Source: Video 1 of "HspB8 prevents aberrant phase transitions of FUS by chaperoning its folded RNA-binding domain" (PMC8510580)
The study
The authors reconstitute condensates from purified FUS, an RNA-binding protein, and use microscopy and crosslinking mass spectrometry to study how they change with time and whether the small heat shock protein HspB8 affects this.

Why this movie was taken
To follow fresh droplets placed with already aged FUS. No cells are filmed. The protein is FUS carrying the ALS-linked G156E mutation, tagged with GFP (shown in grey); HspB8 is not shown separately. FUS aged for more than 24 h was put in a flow chamber with PEG-passivated bottom glass; fresh droplets were then added with or without 20 µM HspB8. Columns are the two conditions, unlabelled; left without and right with HspB8 is inferred from the matching figure's order. Top row: maximum projection; bottom row: projection along y (side view), stretched 3-fold to match the scale. Spinning disk stacks every 30 min, printed clock 0 to 24 h. Local contrast was enhanced, brightness set automatically and drift corrected, so intensities are not quantitative. Scale bar 20 µm.

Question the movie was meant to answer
What happens to the fresh droplets and the aged material over time, and does it differ between conditions?

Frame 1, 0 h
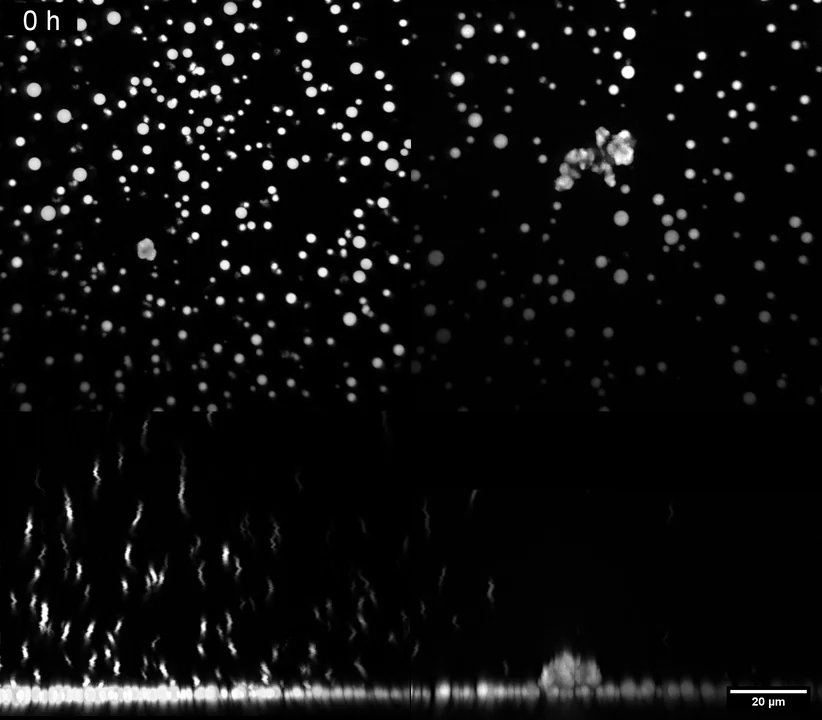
FUS G156E forms liquid-like condensates by weak, multivalent contacts between its disordered, tyrosine-rich prion-like domain and its arginine-rich RNA-binding half. From other work, such droplets fuse and exchange molecules when fresh, but harden and can grow fibres with age, and the G156E mutation speeds this up. Fresh droplets here share a chamber with FUS aged for more than 24 h, so the experiment asks whether aged protein draws in or converts fresh protein, and whether HspB8, a chaperone that holds misfolding-prone proteins without using ATP, prevents it.

At 0 h the fresh FUS is still in its droplet state in both conditions: the droplets are round, as surface tension would make them, and many have already sunk to the glass as a single layer. Others, mostly without HspB8 (inferred left), are still settling; their wavering streaks in the side view are droplets drifting while the stack was taken, not fibres. The aged FUS keeps an irregular, lobed shape, probably because hardened droplets stuck together without relaxing into a sphere. No fibres are evident. The HspB8 side starts with a much larger aged cluster and fewer droplets, which probably reflects loading and complicates direct comparison.

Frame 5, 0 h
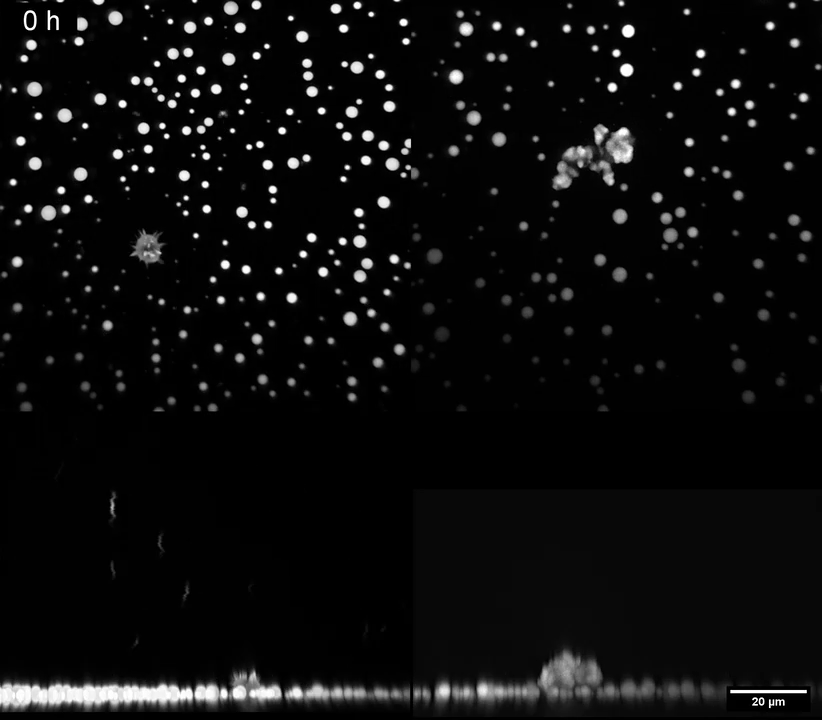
Without HspB8 (inferred), the aged FUS has begun to grow fibres. The compact, lobed particle now bears straight spikes a few micrometres long, pointing outward on all sides and, in the side view, upward. The clock still reads 0 h but probably shows whole hours, so this took about 30 minutes. Such speed suggests that the aged FUS already carried ordered, fibre-like structure whose ends act as templates for new protein. The neighbouring droplets stay round and show no spikes of their own, so the fibres probably draw on dissolved FUS that droplets can replenish. Rearrangement of protein within the aged particle could also contribute.

With HspB8, the larger aged cluster keeps its lobes and shows no clear spikes, as expected if the chaperone blocks templating, but one cluster per condition cannot establish this. Most suspended droplets have now settled onto the glass, so the loss of streaks is sedimentation, not droplet consumption.

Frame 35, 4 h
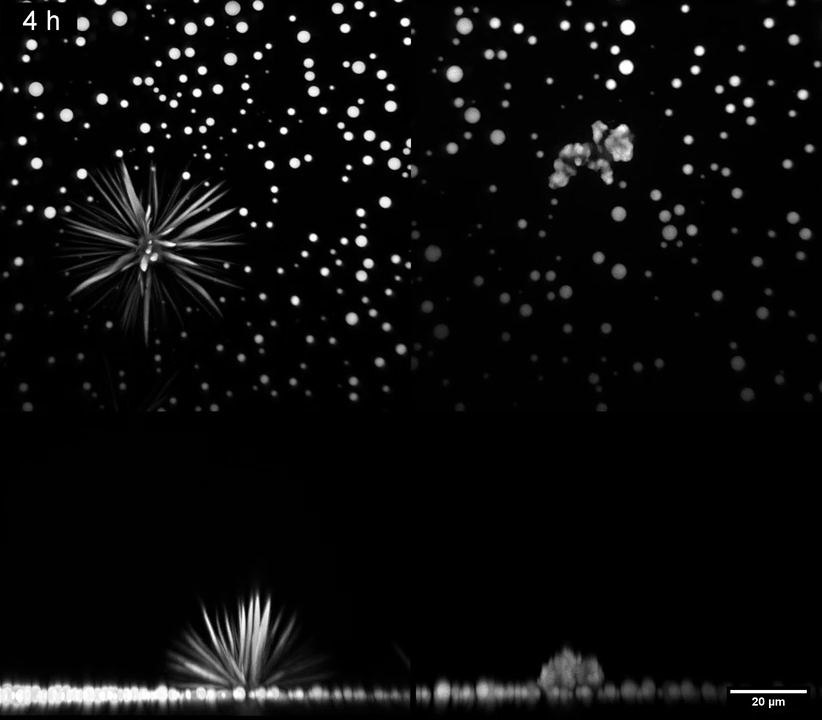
Without HspB8 (inferred), the aged FUS has become a seed that keeps converting new protein into fibres. The spikes lengthen fairly steadily, by roughly 5 to 6 µm per hour, into a starburst with arms over 20 µm long. So much material from such a small particle argues against the rearrangement I allowed earlier. Fibres also rise about as far into droplet-free solution as they spread along the glass, which suggests that they add dissolved FUS; in other work, preformed FUS assemblies seed soluble FUS even below the concentration needed for droplets (PMC10183042). Each visible arm is probably a bundle, since single FUS fibres are too thin to resolve.

The droplets nearest the starburst are dissolving: within about 25 µm of the seed they lose roughly 30% of their diameter, at 25 to 40 µm about 15%, and beyond that they hardly change. Some small ones disappear as the arm tips approach. This gradient, seen within one field, fits droplets releasing FUS to replace what the fibres take up. Faint fibres also enter at one edge, probably from a second seed outside the field.

With HspB8, the aged cluster grows no fibres, so their absence is not just a short delay. Its droplets stay separate and widen only slightly.

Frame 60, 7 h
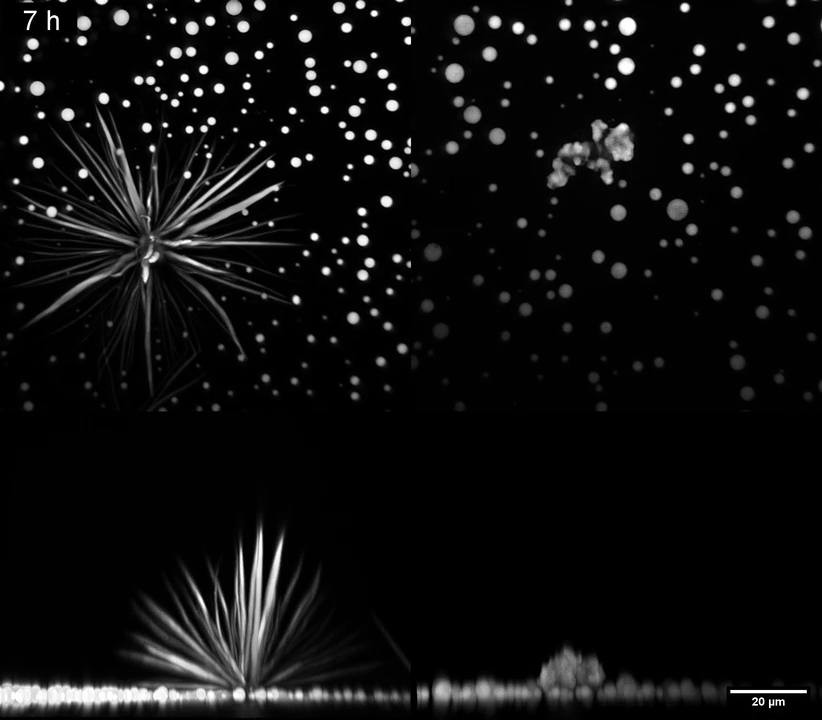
Without HspB8 (inferred), the aged FUS keeps adding protein at an undiminished pace: its arms now reach about 40 µm along the glass and slightly further into solution, still gaining roughly 5 to 6 µm per hour. Growth this steady suggests that dissolved FUS is not yet limiting, probably because nearby droplets still dissolve to replenish it: they shrink a little further, and several small ones vanish about when an arm tip reaches them, whereas distant droplets do not shrink. Several arms curve or fan out, as flexible bundles of finer fibres might. The surviving droplets stay compact and start no new starbursts, so proximity to fibres does not quickly turn a droplet into a seed.

With HspB8, the aged cluster remains lobed and spike-free. A neighbouring trio, a separate pair, and a large droplet with its smaller neighbour each merge into one larger round droplet between 6 and 7 h, so at least some FUS there is still liquid. Most droplets, including isolated ones, also widen by about 10% since 4 h, so they are swelling or taking up material rather than only merging. No comparably clear fusion occurs on the other side, but this alone does not establish a difference in droplet fluidity.

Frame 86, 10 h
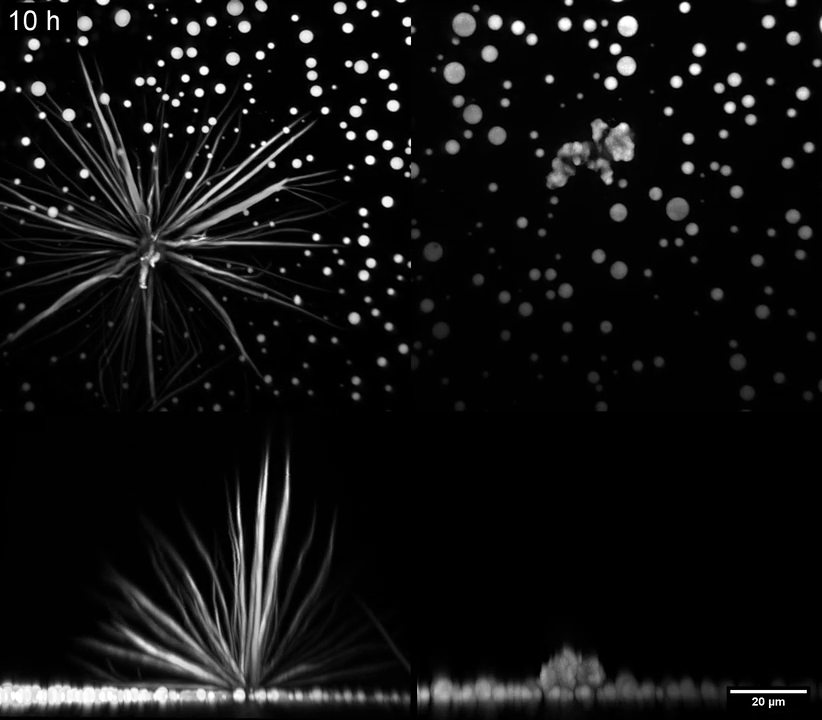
Without HspB8 (inferred), fibre growth is becoming uneven, which suggests that the supply of FUS now differs with direction. The tallest arms gain about 7 µm per hour and reach roughly 65 µm into open solution, while many arms along the glass gain 4 to 5 µm per hour. By contrast, the arm pointing toward the fibres that enter from the edge barely lengthens, and a curved neighbour stops where it meets a droplet in projection. Two seeds may be depleting the solution between them, although obstruction is also possible, so my earlier statement that FUS is not limiting may not hold locally. One thick arm now splays into fine strands at its tip, supporting a bundled structure. The droplets that survive near the starburst have almost stopped shrinking and sprout no fibres, so lying near fibres still does not visibly convert them. They may be hardening and releasing less FUS.

With HspB8, the aged cluster stays spike-free. Nearly all droplets, including isolated ones, widen by another 10% or so, yet no further fusion occurs, perhaps because few touch. Growth without fusion points to swelling or uptake of dissolved protein, which the movie cannot tell apart.

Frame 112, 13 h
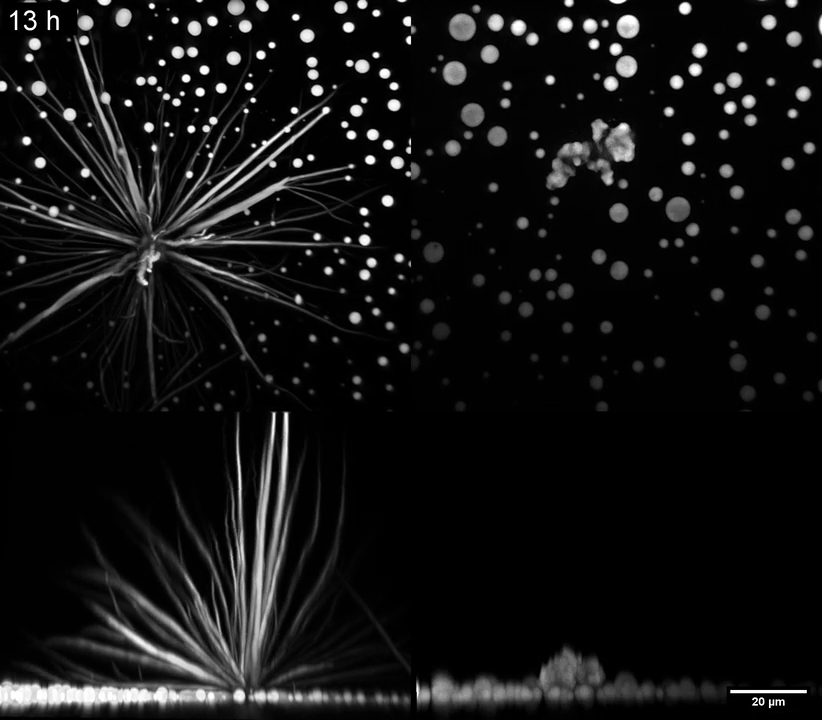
Without HspB8 (inferred), fibres now grow mainly into open solution. The two tallest arms leave the imaged volume by about 11 h and a third follows by 13 h. Shorter upright arms still gain roughly 6 µm per hour, so their tips remain active, but several long arms along the glass have slowed to about 2 µm per hour or stopped.

This slowing extends beyond the side facing the second seed, so competition between seeds cannot be the whole explanation. Several slowed arms end at droplets in projection: one thick arm halts once it reaches a droplet at about 11 h. This fits obstruction, though local depletion is possible too. Droplets between the arms sprout no fibres and no longer shrink. My earlier picture of droplets replenishing the solution is therefore less secure: they may release FUS more slowly as they age, while upright tips draw on the larger pool above.

With HspB8, at least some droplets are still liquid: one large droplet absorbs a small neighbour by 11.5 h, and three more neighbouring pairs merge by 13 h. Droplets also keep widening, by about 8% since 10 h. The aged cluster stays spike-free, so suppression of fibre growth, if due to the chaperone, lasts at least 13 h.

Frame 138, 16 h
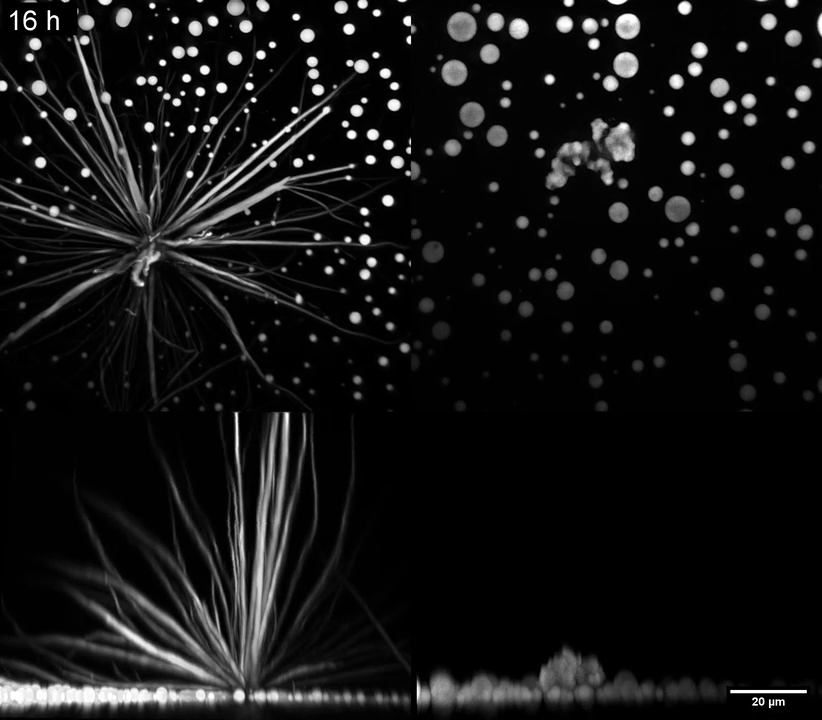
Without HspB8 (inferred), the fibre tips are still adding FUS, but more slowly. The free upright arms gain roughly 4 to 5 µm per hour, down from about 6, and two more leave the imaged volume. This fits gradual depletion of the solution, although growth has not stopped.

Near the glass, two thick arms remain stalled where they meet droplets, while a thinner neighbour and another arm still advance about 3 µm per hour. Such differences between neighbours favour local obstruction over depletion alone, though their heights may differ. The droplets sprout no fibres.

With HspB8, four more pairs of neighbouring droplets have each merged into one larger, round droplet, so at least some FUS remains liquid after 13 h. Droplets also widen further, though by only about 5%, so this growth is slowing. On the other side, several close pairs stay separate with apparent gaps of about half a micrometre, no wider than those across which droplets with HspB8 later fuse. This hints at hardening without HspB8, although the brighter display there can make gaps look narrower. The aged cluster with HspB8 grows no fibres, so fibre growth can be absent while its droplets stay fluid.

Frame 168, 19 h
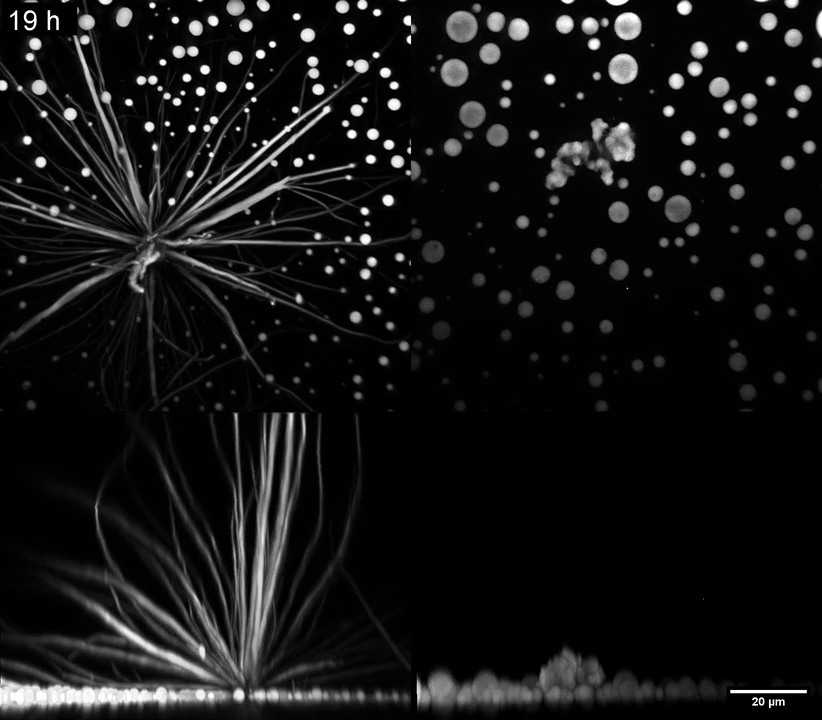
With HspB8 (inferred), some FUS is still liquid late in the experiment. A large droplet absorbs its smaller neighbour and a separate pair merges, each becoming round by the latest frame at 19 h. The aged cluster still grows no spikes. Other neighbouring pairs there stay separate, but their apparent gaps of 1 to 2 µm are wider than the roughly half-micrometre gaps of the unfused pairs without HspB8. Those closer pairs therefore remain the better hint of hardening, though not proof.

Without HspB8, fibre assembly continues mainly in the open solution. A curved arm gains roughly 5 µm per hour until it reaches the top of the imaged volume, then kinks partway along and leans toward a neighbouring arm. Bending or buckling of a thin bundle could explain this, perhaps after contact with another fibre or a surface above. Near the glass, the thick arms that meet droplets remain stalled, while another arm creeps forward. A compact body, possibly a late-settling droplet, lodges among the arms about 12 µm above the glass by 17 h. Neither it nor the surface droplets visibly sprout fibres.

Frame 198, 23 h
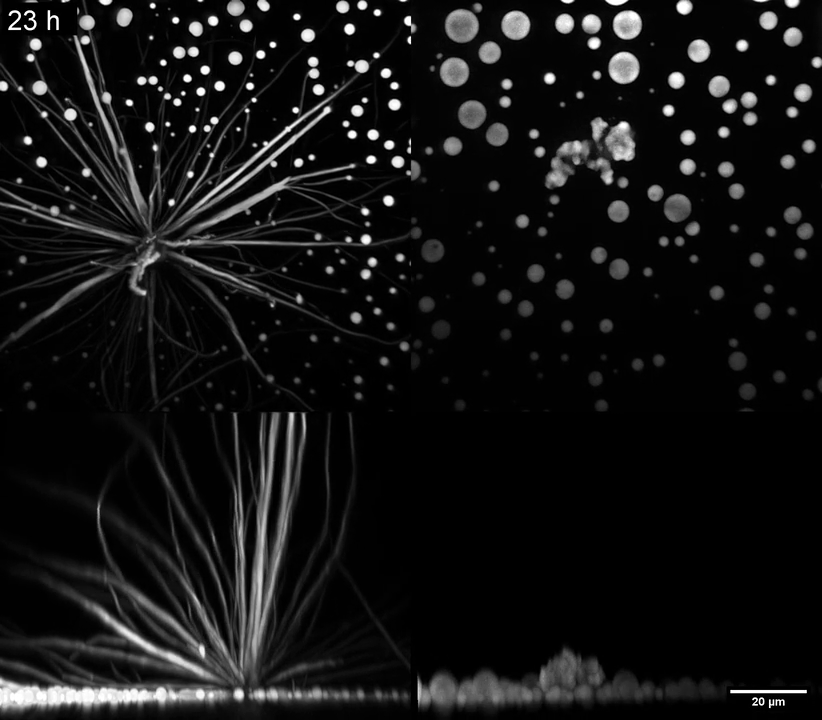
With HspB8 (inferred), some droplets still behave as liquid beyond 20 h. Two close pairs of large droplets each merge into one round droplet, by 20 and 21 h, within an hour or less, and two other droplets absorb smaller neighbours by about 21 h. Pairs that looked unreactive at 19 h can therefore still fuse, probably once growth or slight drift brings them into contact. Without HspB8 I see no comparable fusion, even between pairs that appear closer together than these were at 19 h, which again hints at hardening, though those droplets are smaller and true contact is uncertain. The aged cluster with HspB8 keeps its lobes and grows no fibres.

Without HspB8, the starburst changes little: the thick arms near the glass remain stalled, while a thin upright arm reaches the top of the imaged volume. Other upright arms lean sideways by a few micrometres, as thin bundles anchored mainly at the seed might. Most tall tips now lie outside the volume, so this quiet does not prove that assembly has stopped. Round droplets persist beside the fibres, so seeding has left much of the condensed FUS visibly unconverted.

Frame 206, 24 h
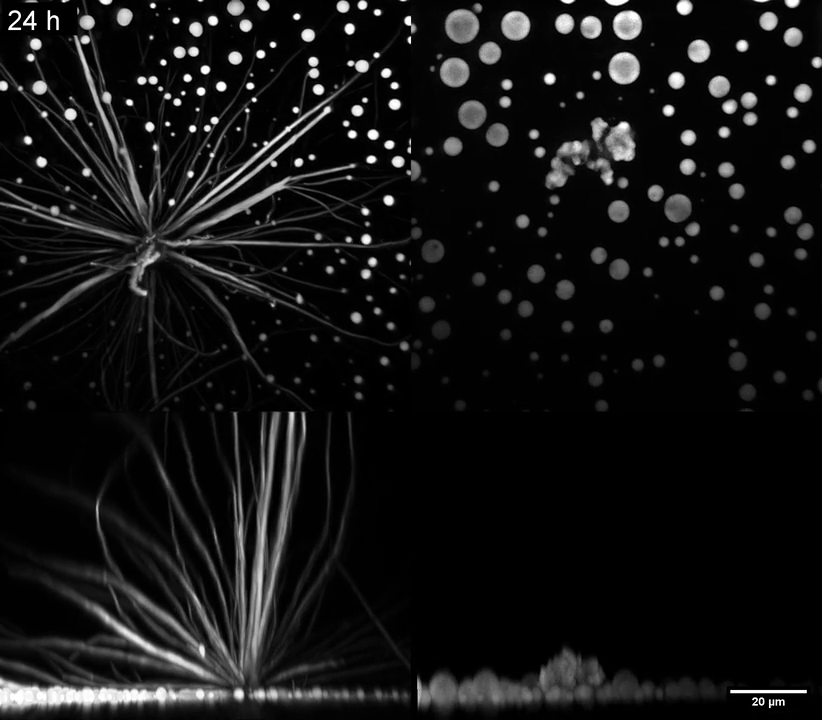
With HspB8 (inferred), at least some FUS remains liquid at the end. A small droplet beneath one of two large neighbours disappears as that neighbour shifts toward its position and stays round, most simply a fusion. The two large neighbours still do not merge, probably because they do not quite touch. The aged cluster keeps its lobes and has grown no fibres in 24 h.

Without HspB8, the starburst is nearly static near the glass: the thick arms stay stalled and droplets between them remain round. Among the upright arms, a thin, wavy one now becomes visible up to the top of the imaged volume, either by late growth or by swinging clear of its neighbours.

Overall, the aged FUS acted as a seed only without the chaperone, converting mainly dissolved protein rather than neighbouring droplets directly. HspB8 may block templating or keep free FUS unavailable, but one unmatched aged cluster per condition cannot separate these.

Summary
FUS G156E condenses into droplets through weak contacts, and aged FUS can template its assembly into fibres. At 0 h, fresh droplets lay beside lobed aged FUS in both conditions. Without HspB8 (inferred left), the aged particle sprouted spikes within about 30 minutes. By 4 h it was a starburst with arms over 20 µm long, gaining 5 to 6 µm per hour. Droplets within about 25 µm of the seed meanwhile lost roughly 30% of their diameter and some vanished, while distant ones did not shrink. The aged FUS therefore probably took up mainly dissolved protein, which nearby droplets replenished. From about 7 to 10 h, surviving droplets almost stopped shrinking. Several arms near the glass then slowed or stalled, often at droplets, while upright arms kept growing and left the imaged volume. By 23 to 24 h the starburst was nearly static. No droplet visibly sprouted fibres.

With HspB8, the aged cluster kept its lobes and grew no visible fibres for 24 h. Droplets fused from 6 to 7 h until after 23 h, in about 18 events, so at least some FUS remained liquid. Droplets also grew: their median diameter rose about 30% by 13 h and about 40% by 24 h, including isolated ones.

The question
The movie answers this partly. The difference is clear: aged FUS grows into a starburst without HspB8 (4, 13 and 24 h), whereas the aged cluster with HspB8 stays lobed and fibre-free. Fresh droplets also diverge: without HspB8 those near the starburst shrink or dissolve, whereas with it most enlarge. Clear fusions occur only with HspB8, although several pairs without it appear at least as close, which hints at hardening but is confounded by droplet size, brighter display and uncertain contact. The cause is less certain: there is one field per condition, the aged clusters and droplet loads differ, and the column identity is inferred. The movie cannot distinguish blocked templating from reduced free FUS or a cluster lacking active seeds. A commentary on the study (PMC8510577) reports that HspB8 binds FUS's folded RNA-recognition domain inside condensates and prevents fibre formation there; the movie does not show this binding.

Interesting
1. With HspB8, droplets grow mainly between 4 and 16 h and then level off. Growth by 13 h is uneven across the field, about 60% in diameter toward one edge and 23% toward the other, and the surface layer thickens at the faster edge, so flattening on the glass does not explain it. The aged cluster's outline also widens by roughly a fifth in area. Swelling, uptake of dissolved protein or ripening could explain this; fusion alone cannot. Confidence in the growth is good, in its cause low; fixed-exposure imaging with labelled HspB8 would test it.

2. Without HspB8, nearby droplets dissolve early and then persist among fibres. They may have hardened and stopped releasing FUS, or the solution may have reached equilibrium with them. The change is clear, the cause is not. Photobleaching the droplets and measuring dissolved FUS over time would help, as would adding differently labelled fresh FUS to see whether the tips resume growth.

3. With HspB8, one droplet carries a small dark spot from about 7 h to 24 h. It could be a trapped pocket of dilute solution or excluded material, suggesting slow internal rearrangement. Confidence is low from one droplet; higher-resolution stacks with a soluble dye would test it.

